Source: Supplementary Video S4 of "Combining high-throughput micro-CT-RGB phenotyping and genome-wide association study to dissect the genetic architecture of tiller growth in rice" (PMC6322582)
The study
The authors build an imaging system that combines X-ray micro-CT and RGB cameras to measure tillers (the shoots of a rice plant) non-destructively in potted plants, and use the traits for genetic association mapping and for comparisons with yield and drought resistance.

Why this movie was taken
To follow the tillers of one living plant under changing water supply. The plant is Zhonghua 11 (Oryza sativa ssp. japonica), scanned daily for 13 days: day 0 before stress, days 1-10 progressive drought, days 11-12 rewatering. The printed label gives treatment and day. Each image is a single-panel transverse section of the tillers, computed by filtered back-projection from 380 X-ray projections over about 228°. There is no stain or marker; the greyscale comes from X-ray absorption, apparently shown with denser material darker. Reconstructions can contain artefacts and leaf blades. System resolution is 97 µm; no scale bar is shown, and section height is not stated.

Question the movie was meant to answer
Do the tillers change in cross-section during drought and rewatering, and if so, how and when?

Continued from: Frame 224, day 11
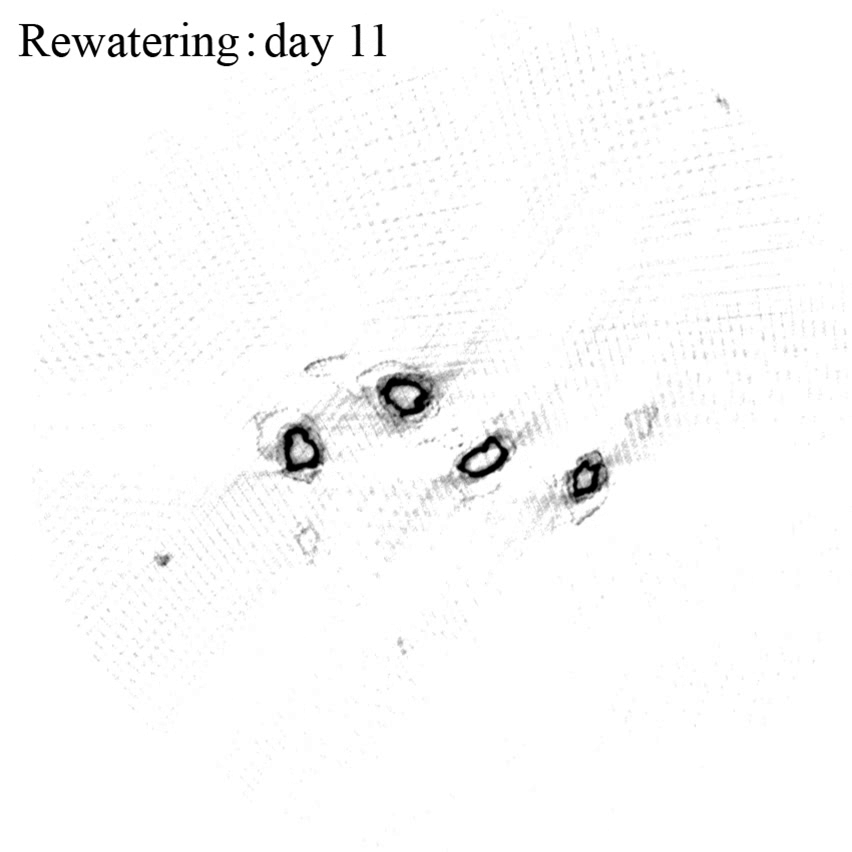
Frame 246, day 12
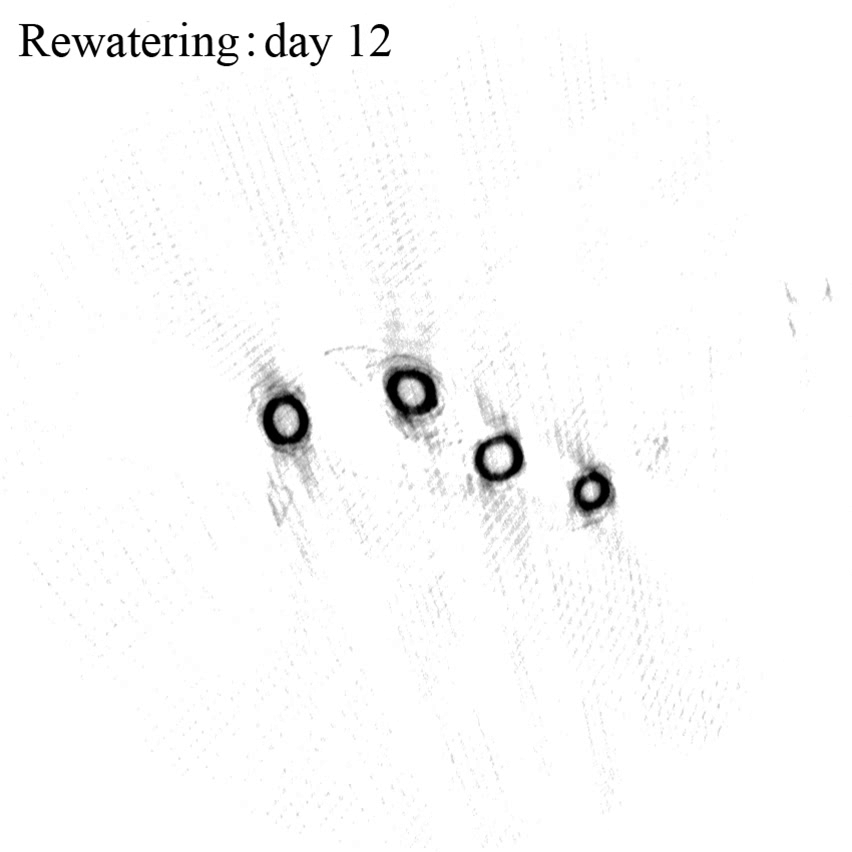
The culms have reinflated: between the two rewatering scans, all four regained thick, strongly absorbing walls and nearly round outlines. The leftmost has lost its dent, the second its notch, the third has gone from a flattened, notched form to a ring, and the rightmost is no longer angular. The pith cavities are back to about their day 7 area, and the walls to roughly nine-tenths of their day 7 thickness. Folds facing different ways disappeared together, so the new streak direction cannot explain it.

One day is too short to rebuild this much wall, so water probably re-entered existing parenchyma, and returning turgor pushed the buckles out. That needs some working water transport and many cells with intact membranes. It need not mean that every vessel refilled: in fully rewatered maize, root pressure helped restore stem conductance overnight (PMC5408072), but embolised wheat roots did not refill (PMC11638109). Day 11 therefore caught a delay, not permanent collapse of the culms.

The sheaths have not visibly followed. Their regular chambers remain absent, and a thin strip still stands off the second culm. Older sheaths may have died, though thin walls are recovered unreliably.

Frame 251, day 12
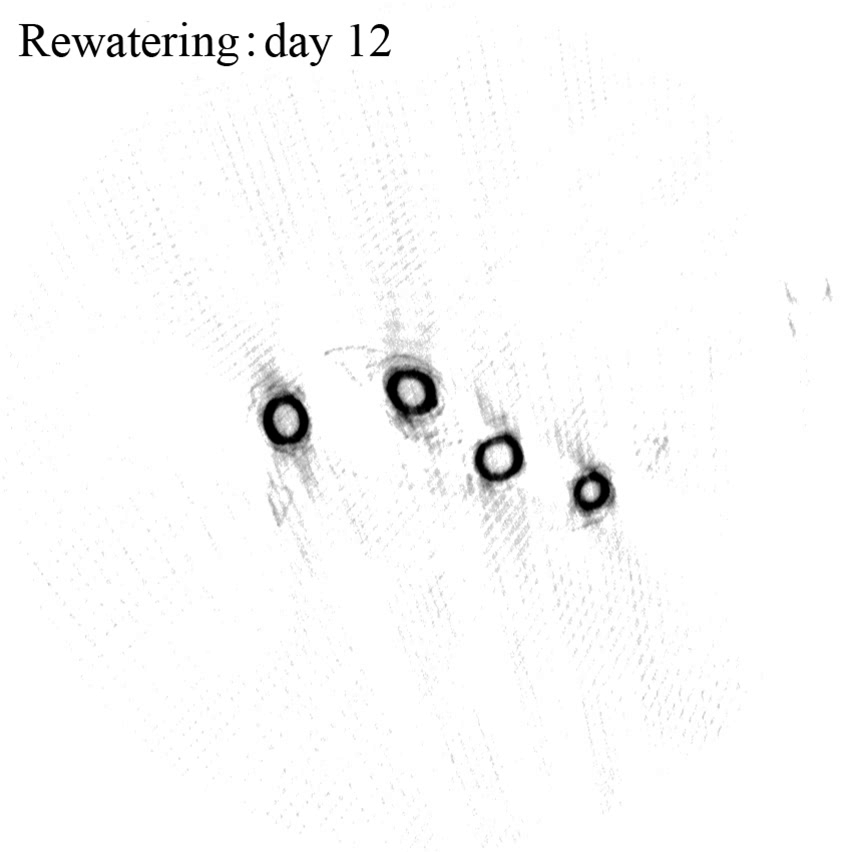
The tillers show no further change: this is still the day 12 scan, so all four culms keep the same thick, strongly absorbing walls and open pith cavities. The match cannot count as a second measurement, and whether the recovery lasts is not tested here.

Across the series, two tissues failed at different times. The chambered sheaths drew in gradually from about day 5, while the culms held their walls and cavities through day 7. The culms then thinned from day 8, buckled by day 9, were still more closed in at the first rewatering scan, and reinflated by the next. An abrupt culm collapse after gradual sheath loss suggests that stored water and stiff tissue protected the stem until turgor could no longer support its wall; the delayed rebound probably reflects the time needed to restore water delivery and refill living cells. Regained shape does not show that photosynthesis, growth or every xylem vessel recovered. The sheaths still lack their regular chambers, so their fate remains open.

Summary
Each tiller is a hollow culm wrapped in leaf sheaths. Living parenchyma, supplied by xylem, fills much of the culm wall, and its turgor probably works with stiff fibres to keep the tube round. The sheaths are thinner and contain pale compartments consistent with aerenchyma.

The two tissues failed in sequence. From day 0 through day 7 the four culms kept thick walls and pith cavities of nearly constant size, but the sheaths around them slimmed: slightly by day 5, clearly by day 6, and by about 8-16% of the outline radius on all four tillers by day 7. Individual folds came and went between scans, but this overall trend did not. On day 8 the sheath chambers collapsed and three of the four culm walls thinned by 15-20%. By day 9 all four walls were about a third thinner than on day 7 and were buckling, most strikingly into a kidney shape in the third culm. The cavities went on narrowing through the last drought day and were smallest at the first rewatering scan, day 11.

By day 12 the culms were nearly round again, with cavities near their day 7 size and walls at roughly nine-tenths of their day 7 thickness. Rapid refilling of surviving parenchyma is the likeliest cause. The chambered sheaths did not visibly recover.

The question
Yes, the tillers change in cross-section, and the movie shows when: gradual sheath slimming from about day 5, culm shrinkage on day 8, buckling by day 9, the most closed form on day 11, and a return to rounded culms on day 12. Comparing days 2, 7, 9, 11 and 12 shows this best; days 0, 2 and 7 are a fair test of early change because their streaks run nearly alike.

It answers how only partly. Loss and return of turgor fit the speed and reversibility of the culm change, but neither turgor nor water content was measured. The culms end slightly smaller than on day 7, and sheath recovery was not seen. With one plant and no watered control, the early sheath slimming may mix drying with normal ageing, and its exact start is uncertain because thin walls are recovered unevenly.

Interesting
1. The culms held for a week and then failed almost together, three on day 8 and the fourth by day 9. They may share one water supply and reach a common turgor threshold. I am confident of the timing, moderately of the cause. Hourly scans with soil moisture, stem water potential and stomatal conductance would test it.

2. The culms buckled differently: the third folded deeply, while the rightmost became small and angular. Wall thickness, fibre arrangement or sheath support could set where a culm fails. The shapes are convincing; the cause is a guess. Mapping fibres in histological sections after scanning, and comparing culms with and without sheaths, would test it.

3. The sheaths shrank first and stayed degraded, while the culms shrank last and rebounded. The plant may sacrifice leaf tissue while preserving stems that could carry panicles or new leaves; sheaths may also simply hold less water, age, or refill later. I am fairly confident of the order, but have low confidence in the reason. A watered control, later high-resolution scans with viability staining, and dye tracing of xylem flow could separate ageing, death and delay.

